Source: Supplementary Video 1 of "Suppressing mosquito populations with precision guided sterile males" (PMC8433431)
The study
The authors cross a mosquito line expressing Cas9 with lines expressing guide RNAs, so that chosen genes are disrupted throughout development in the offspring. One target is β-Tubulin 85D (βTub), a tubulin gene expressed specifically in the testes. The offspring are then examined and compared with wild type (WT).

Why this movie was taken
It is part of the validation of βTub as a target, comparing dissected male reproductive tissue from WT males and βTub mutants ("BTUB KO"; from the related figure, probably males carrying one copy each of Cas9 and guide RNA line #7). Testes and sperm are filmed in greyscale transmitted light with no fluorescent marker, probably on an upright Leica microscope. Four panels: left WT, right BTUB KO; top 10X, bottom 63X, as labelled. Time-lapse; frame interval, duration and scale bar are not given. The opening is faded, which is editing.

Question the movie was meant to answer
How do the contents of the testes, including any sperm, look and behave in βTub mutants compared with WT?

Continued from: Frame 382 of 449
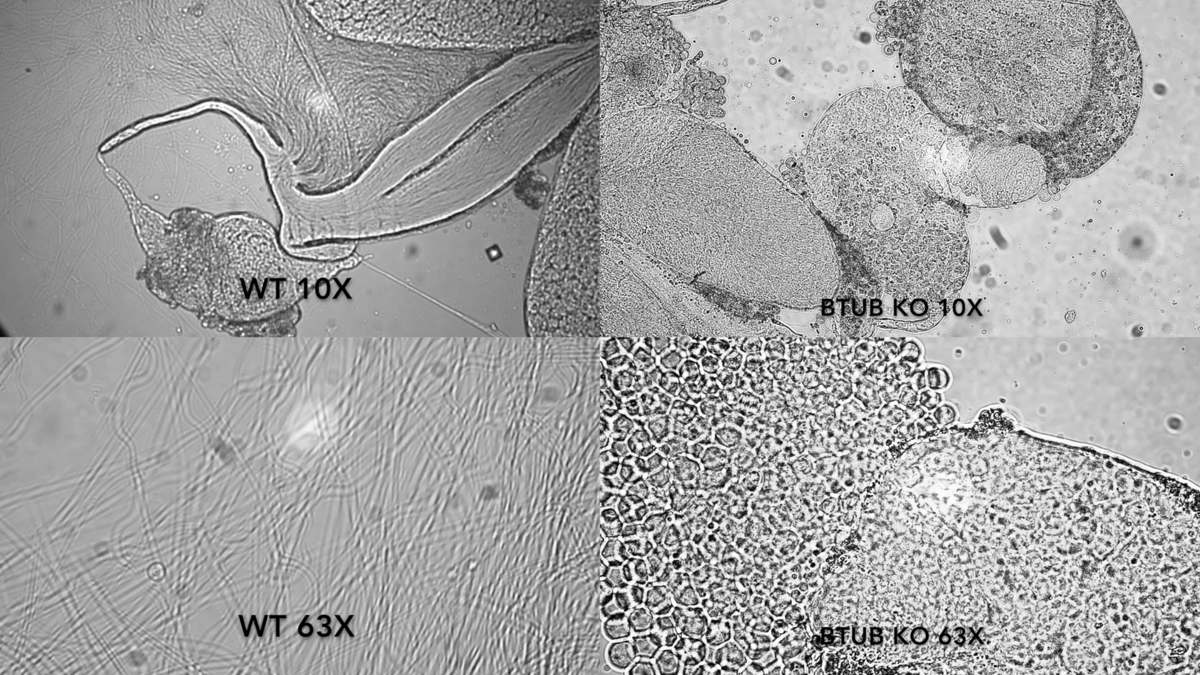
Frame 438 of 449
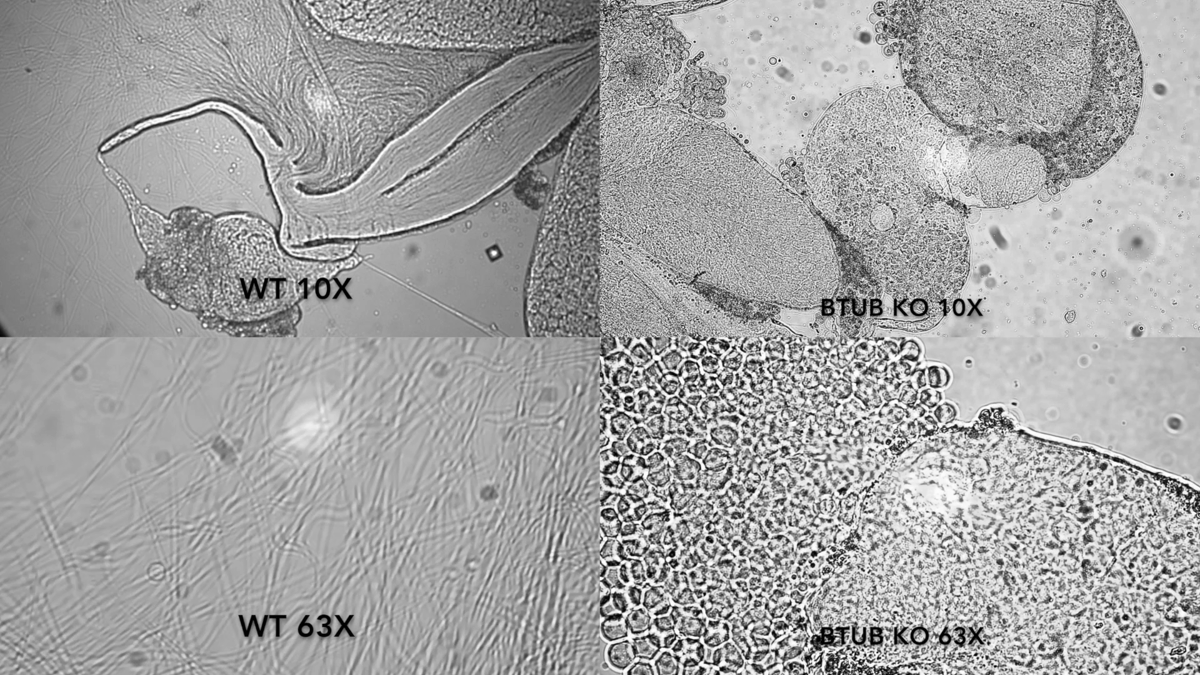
The WT sperm are still beating as the movie nears its end. At 63X, the earlier sinuous curves at the upper left have given way to other paths, while the bundles keep their general direction. In the last few images before this one the whole field, bundles included, loses its finest outlines together. So the short, soft stretches of tail are an imaging change, probably focus or compression, and not tails bending out of the plane one by one. The swirl at 10X is a replayed image and says nothing about slow reorganisation.

The mutant's mass keeps sending material toward its breach, strongly around frames 395 to 411, while the round cells outside shift outward by only about a quarter of a cell diameter. A short oblique line inside the mass fades and resolves in the same place, more like a fold or cell border than a tail. βTub mutant tissue has shown no recognisable sperm throughout, which best fits a block before flagella form. Whether meiosis or elongation fails would need DNA and microtubule staining.

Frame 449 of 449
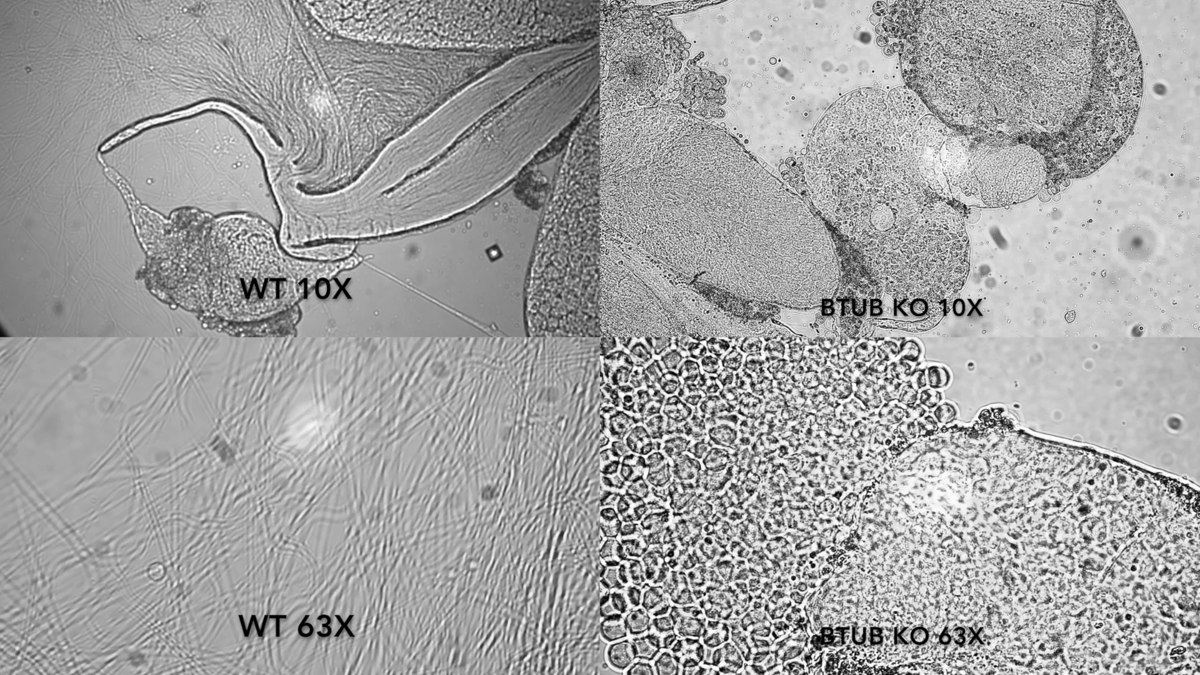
The WT sperm are still bending their tails at the last frame. At 63X, loose tails on the left and through the centre have taken new curves and crossings, while the dense bundles keep their course. The tails across the whole field also regain fine, continuous outlines together at the very end, confirming that their softness was an imaging change and not a weakening or loss of sperm.

The mutant's round cells are still creeping outward from the breach, by a small fraction of a cell diameter, and the sheath did not visibly change. The oblique line inside the sheathed mass now looks somewhat longer and more continuous, but stays in place without bending. It is probably a fold or cell border, though a single immotile filament can't be strictly excluded. With round cells pouring out but no sperm bundles or beating tails seen to the end, loss of βTub probably blocks flagellum assembly, perhaps after an earlier meiotic failure that this movie can't show.

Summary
Mosquito male germ cells normally divide, complete meiosis and elongate in synchronous cysts. Microtubules form each sperm's axoneme, along which dynein bends the tail. Real time between images is unknown, so times are frame numbers. The panels refresh at different rates: WT 63X only every three or four frames, and WT 10X replays the same twelve images, restarting at frames 120, 239 and 358.

The WT male had made abundant long, slender sperm by the first frames. At 10X they stream from a septate tube, probably the paired seminal vesicles, where adult males store sperm [PMC12217529]. Small rearrangements at frames 8, 12 and 16 only hinted at beating. From frame 72 to 449 loose tails at 63X kept forming and losing bends with little common drift, while dense bundles kept their direction. Their dynein was therefore probably active and supplied with ATP after dissection, although no wave could be followed along one tail.

The mutant kept cell-filled lobes. At 63X its sheathed mass pushed round cells, probably germ cells, out through what looks like a breach. They fanned outward in bursts, moving more than a cell diameter in total beyond the breach, with the strongest burst at frames 333–350. Focus steps at frames 264–270 revealed overlapping cells, but no recognisable sperm. Losing βTub therefore probably stops germ cells before they build flagella.

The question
The WT tissue contains many elongated sperm, and their tails move. The βTub mutant tissue contains and releases rounded cells, with no recognisable sperm, bundles or beating tails; what moves there is passive outflow. The movie answers clearly for how the filmed contents look and behave: frame 16 shows the difference in form, frames 72–449 the WT tail movement and the mutant outflow, and frames 265, 270 and 449 the absence of sperm in more than one mutant focal plane. It answers only partly for βTub mutants in general, because we see few fields, probably of one preparation per genotype, and a sparse immotile filament could be missed. It can't show whether meiosis or elongation fails, or prove sterility. In Drosophila suzukii males with both sxl and βtub disrupted, punctured testes likewise release no mature sperm [PMC11785727].

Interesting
1. The mutant's round cells are similar in size and seem intact, and the lobes are not empty. Germ cells may halt at a shared stage and accumulate rather than die. I'm moderately unsure, since gland or fat cells could look similar. Vasa, DNA, spindle and cell-death staining would identify them and their stage, ideally with βTub rescue.

2. WT sperm change shape fastest where loose. In dense bundles the direction lasts all movie, but the fine lines within are also renewed, more slowly. They may be able to move before reaching a female, with crowding slowing them. The difference is well supported; its cause is a guess, and the dissection medium could itself activate them. High-speed imaging of intact vesicles, then of separated bundles in different media, would test this.

3. The mutant organ empties in bursts (near frames 22, 64, 94–136, 307 and 333–350) that draw material inside the mass and cells outside along one stream. The flow is well supported; its drive is not. Pressure on the preparation or contraction of a muscular wall could cause it. Imaging without a coverslip, with wall muscle labelled or relaxed, would separate these.

